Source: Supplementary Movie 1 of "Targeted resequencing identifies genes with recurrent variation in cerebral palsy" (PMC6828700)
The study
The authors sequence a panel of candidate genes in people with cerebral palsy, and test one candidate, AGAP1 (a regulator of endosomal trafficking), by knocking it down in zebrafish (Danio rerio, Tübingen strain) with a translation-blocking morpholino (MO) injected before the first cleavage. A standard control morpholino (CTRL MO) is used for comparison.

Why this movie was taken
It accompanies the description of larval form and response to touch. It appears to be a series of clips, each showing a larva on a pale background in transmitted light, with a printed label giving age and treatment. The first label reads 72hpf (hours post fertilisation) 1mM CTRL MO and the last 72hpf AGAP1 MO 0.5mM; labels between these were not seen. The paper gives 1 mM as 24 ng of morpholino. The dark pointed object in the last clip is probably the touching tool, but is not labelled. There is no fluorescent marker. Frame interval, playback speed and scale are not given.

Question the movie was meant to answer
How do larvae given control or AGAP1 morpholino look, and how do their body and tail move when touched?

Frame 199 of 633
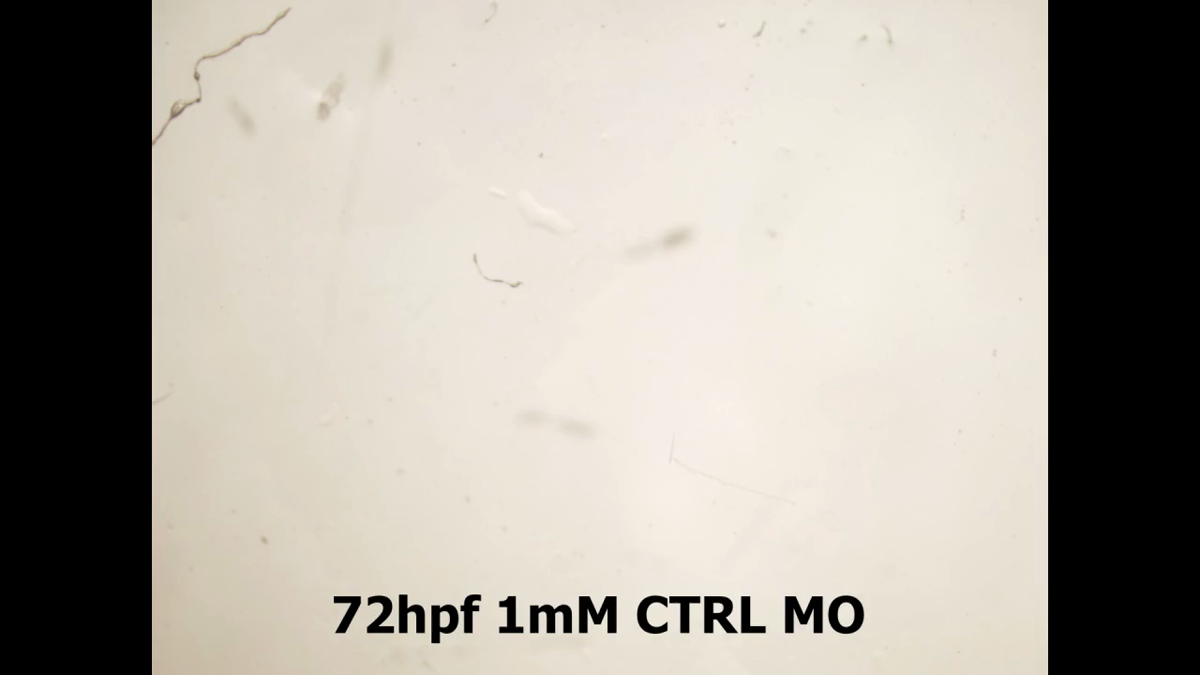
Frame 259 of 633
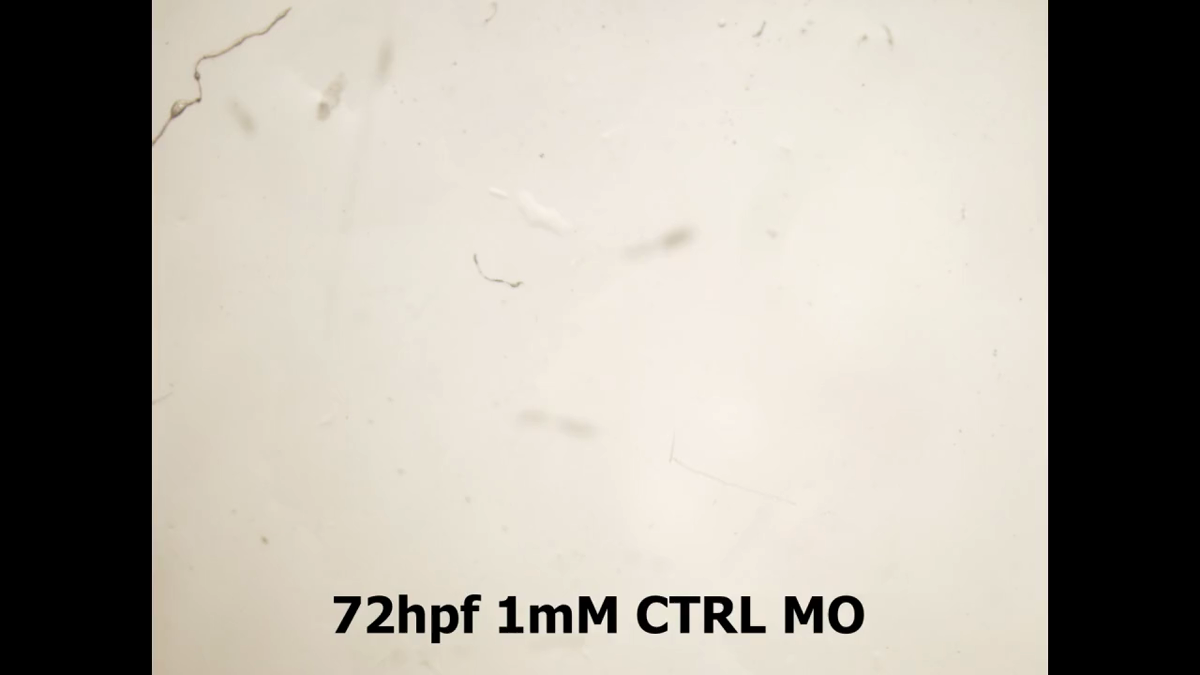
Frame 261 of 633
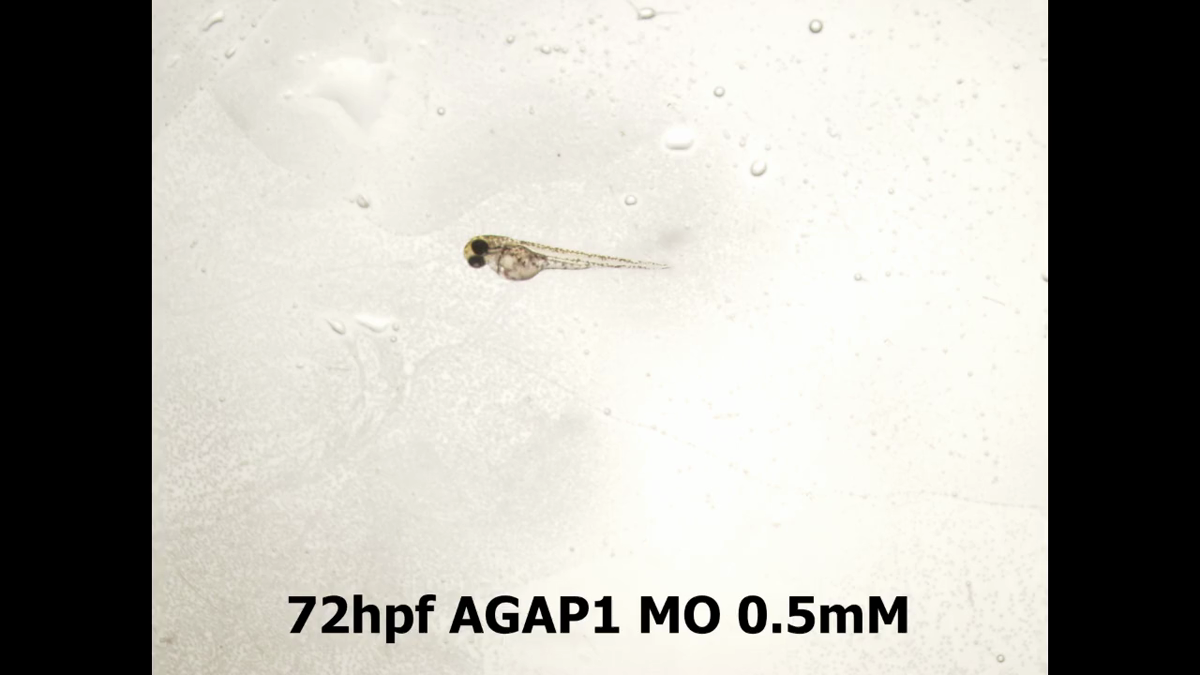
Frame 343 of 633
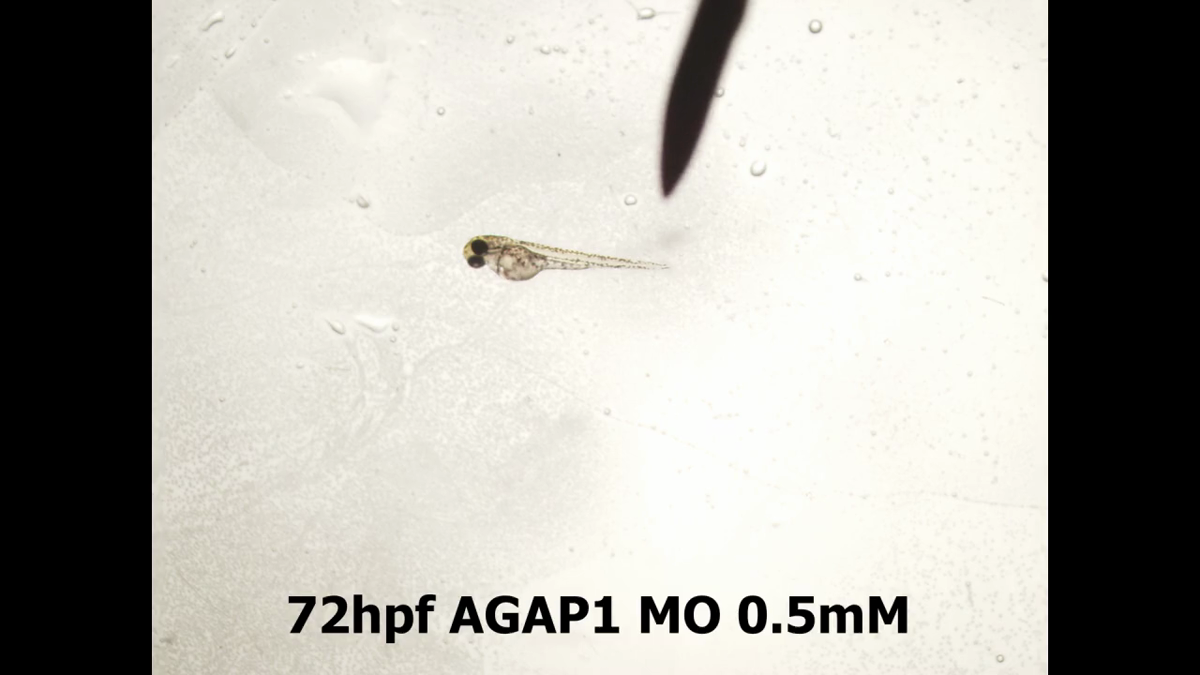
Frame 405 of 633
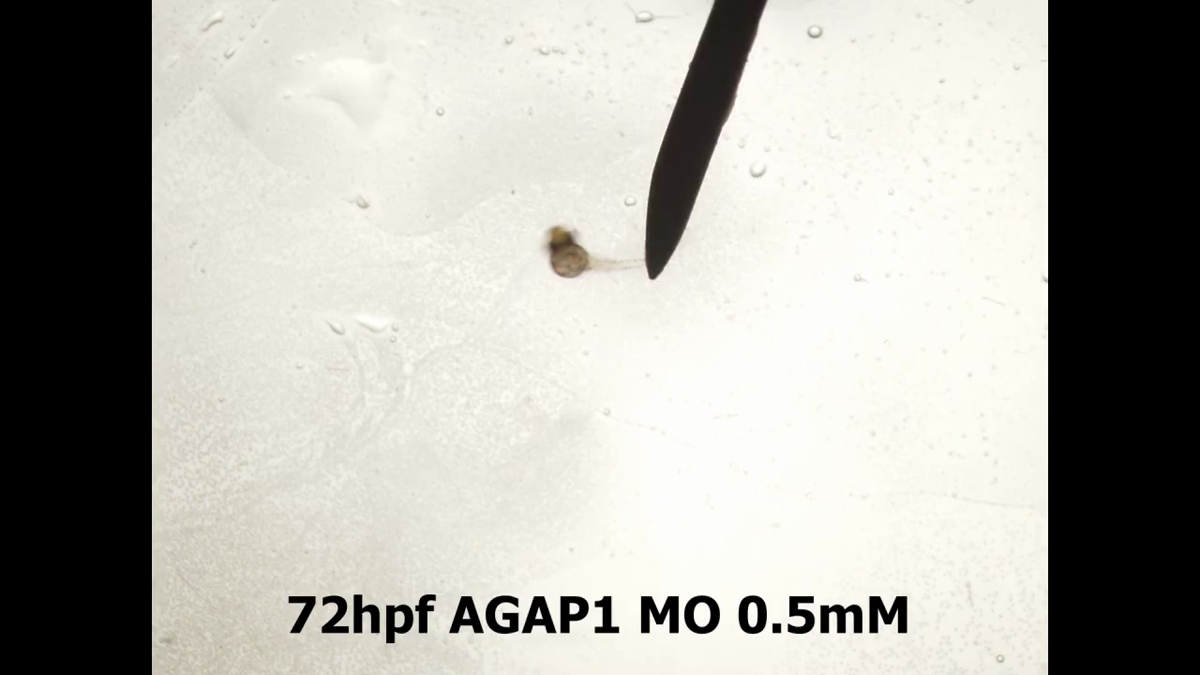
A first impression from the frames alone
Touch evokes strong bends in the AGAP1-morpholino larva but almost no travel, unlike the control. Seen: the pressed control is next found in an S-curve about 0.8 body length away and then leaves the field. The AGAP1-morpholino larva answers four tail touches with folds or turns, but each time ends within roughly 0.1-0.4 body length of its start. In the third response its tail is already clear of the tool and blurred, so pinning cannot explain that case fully. Known: escape needs an initial bend followed by alternating strokes. Inference: touch sensing and muscle contraction work, and the shortfall lies in bout duration, left-right alternation or conversion of strokes into thrust. There is one larva per treatment, with different doses and unmatched touches.

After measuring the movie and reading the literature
Touched AGAP1-knockdown fish bends, relaxes, barely moves away
In four of four tail touches one young zebrafish given an AGAP1-blocking morpholino bent and then straightened less than half a body length from where it began, while the one control fish swam off after its single touch; the slow, unmatched film cannot show why.

What cannot be tested comes first: this movie has one larva per treatment, at different doses (0.5 mM AGAP1 against 1 mM control morpholino) and in different postures, with no rescue and one new image per about six file frames. It can show an outcome, not a cause.

The outcome is real. A healthy larva touched on the tail bends and then swims off with alternating strokes (established knowledge). The control did so in 1 of 1 touch: one image later its head was 0.90 body length away and it formed an S-shaped blur; the next image caught it leaving the field. The AGAP1-morpholino larva bent in 4 of 4 touches. Its head swung 0.23-0.62 length, then it straightened with a net shift of 0.08-0.42, pointing much the same way.

Several measurements limit the 'strong bends, no thrust' reading. The shortening is partly a view effect: area falls by roughly 40-55% and both eyes rotate into view, so the larva pitches and rolls out of the image plane. It rests on its side, the control near upright; sideways strokes would then push at the floor, which is inference. The tail stays nearly straight in 3 of 4 responses, with the tool near it at onset, which fits the authors' rigidity, or contact, as well as a thrust failure. In 1 of 4 the tail curves free of the tool, and the larva then rolls back onto its side without swimming. After the tool has gone no swim follows in any of the four, but the larva is still strongly shortened at that point in only two; in the other two it is nearly straight. Pinning is thus unlikely as the whole answer, not excluded as a contributor.

Some touch sensing and muscle contraction are implied. Bout length, alternation, thrust, balance and stiffness are all untested.

The source paper made the movie to show this contrast and calls it 'tail rigidity when stimulated by touch'. Fig. 2 reports lower activity and fewer tap escapes and turns at 96 hpf, with mRNA rescue, and frequent malformation at 0.5 mM. Similar outcomes are known: ddc morphants with poor touch escape, accordion mutants, and side-lying manganese-treated larvae. The fly orthologue's mutant also moves poorly.

Verdict: a real contrast that the authors already display. What remains is a small descriptive correction from one larva. A selective righting or bout-maintenance deficit is possible, but I give it about 8%.

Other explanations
Rivals overlap, so the figures do not add to 100%.
1. Side-lying posture (about 30% as main cause). A lateral bend in a side-lying fish points towards or away from the floor, giving shortening and little planar travel (inference). For: on its side before and after 4 of 4; area loss, eyes turning into view. Against: in 1 of 4 (533-557) it is near upright and still does not swim. Failing to right may itself be a deficit.
2. General developmental delay or morpholino toxicity (about 40% as contributor). For: at 0.5 mM only about a fifth or less scored normal in Fig. 2b,c, read by eye. Against: mRNA rescue, but at 0.25 mM and 96 hpf, not in this assay. Body length is not shorter than the control's in pixels (206 against 206), but magnification is not given.
3. Stiff tail, the authors' wording (about 35% as contributor). For: tail nearly straight in 3 of 4. Against: tool near the tail at onset in those three; tail curves in the fourth.
4. Pinning or adhesion by the tool (about 12%). For: tip near tail at onset in 3 of 4, and the larva is already nearly straight at 607. Against: no departure after release in 4 of 4; tail free at 527.
5. Simultaneous two-sided contraction, as in accordion mutants (under 10%). Against: one-sided bends at 463 and 527; shortening comes with turning of the head.
6. Sampling artefact (about 5%). Missed images could hide strokes, not the lack of net travel.

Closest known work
Nearest: PMC6828700 (opened; source). Same movie, reduced motility and escape with rescue; it says tail rigidity and quantifies tap, light and dark activity at 96 hpf. Left as new: only the description that this larva bends but does not travel, that its tail can curve (1 of 4), and that it lies on its side.
PMC10548112 (opened passages): fly AGAP1 orthologue CenG1a has impaired locomotion (citing Jin 2020) and reduced neuromuscular junction growth; different animal.
PMC3734303 (opened passages): ddc morphant zebrafish with fewer normal touch escapes and shorter bodies; same kind of result, different gene.
PMC11395142 (opened passages): accordion zebrafish, touch gives bilateral contraction that prevents swimming; here bends are one-sided.
PMC4213728 (opened abstract and introduction): manganese-treated larvae float on their sides, with long tail bends and fewer startles; different cause.
PMC7874208 (opened passages): synj1 mutants cannot stay upright; no touch comparison read.
AGAP1 searches found no other zebrafish AGAP1 study.

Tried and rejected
My first-draft claim that the tool is clear while the larva is still bent in all four: narrowed to 2 of 4 clearly, 2 of 4 mildly. First length scale corrected to 206 px. Threshold segmentation on half-size frames merged tool and larva; replaced; frames 407 and 607 failed there and were redone with a local background. Counting strokes or bend speed: rejected, refresh too slow. Adhesion as sole cause: rejected, the tail tip shifts between responses and is free in response 3. Grey smudge near the tail: stays put when the fish moves, so debris or optics. No other movies to open.

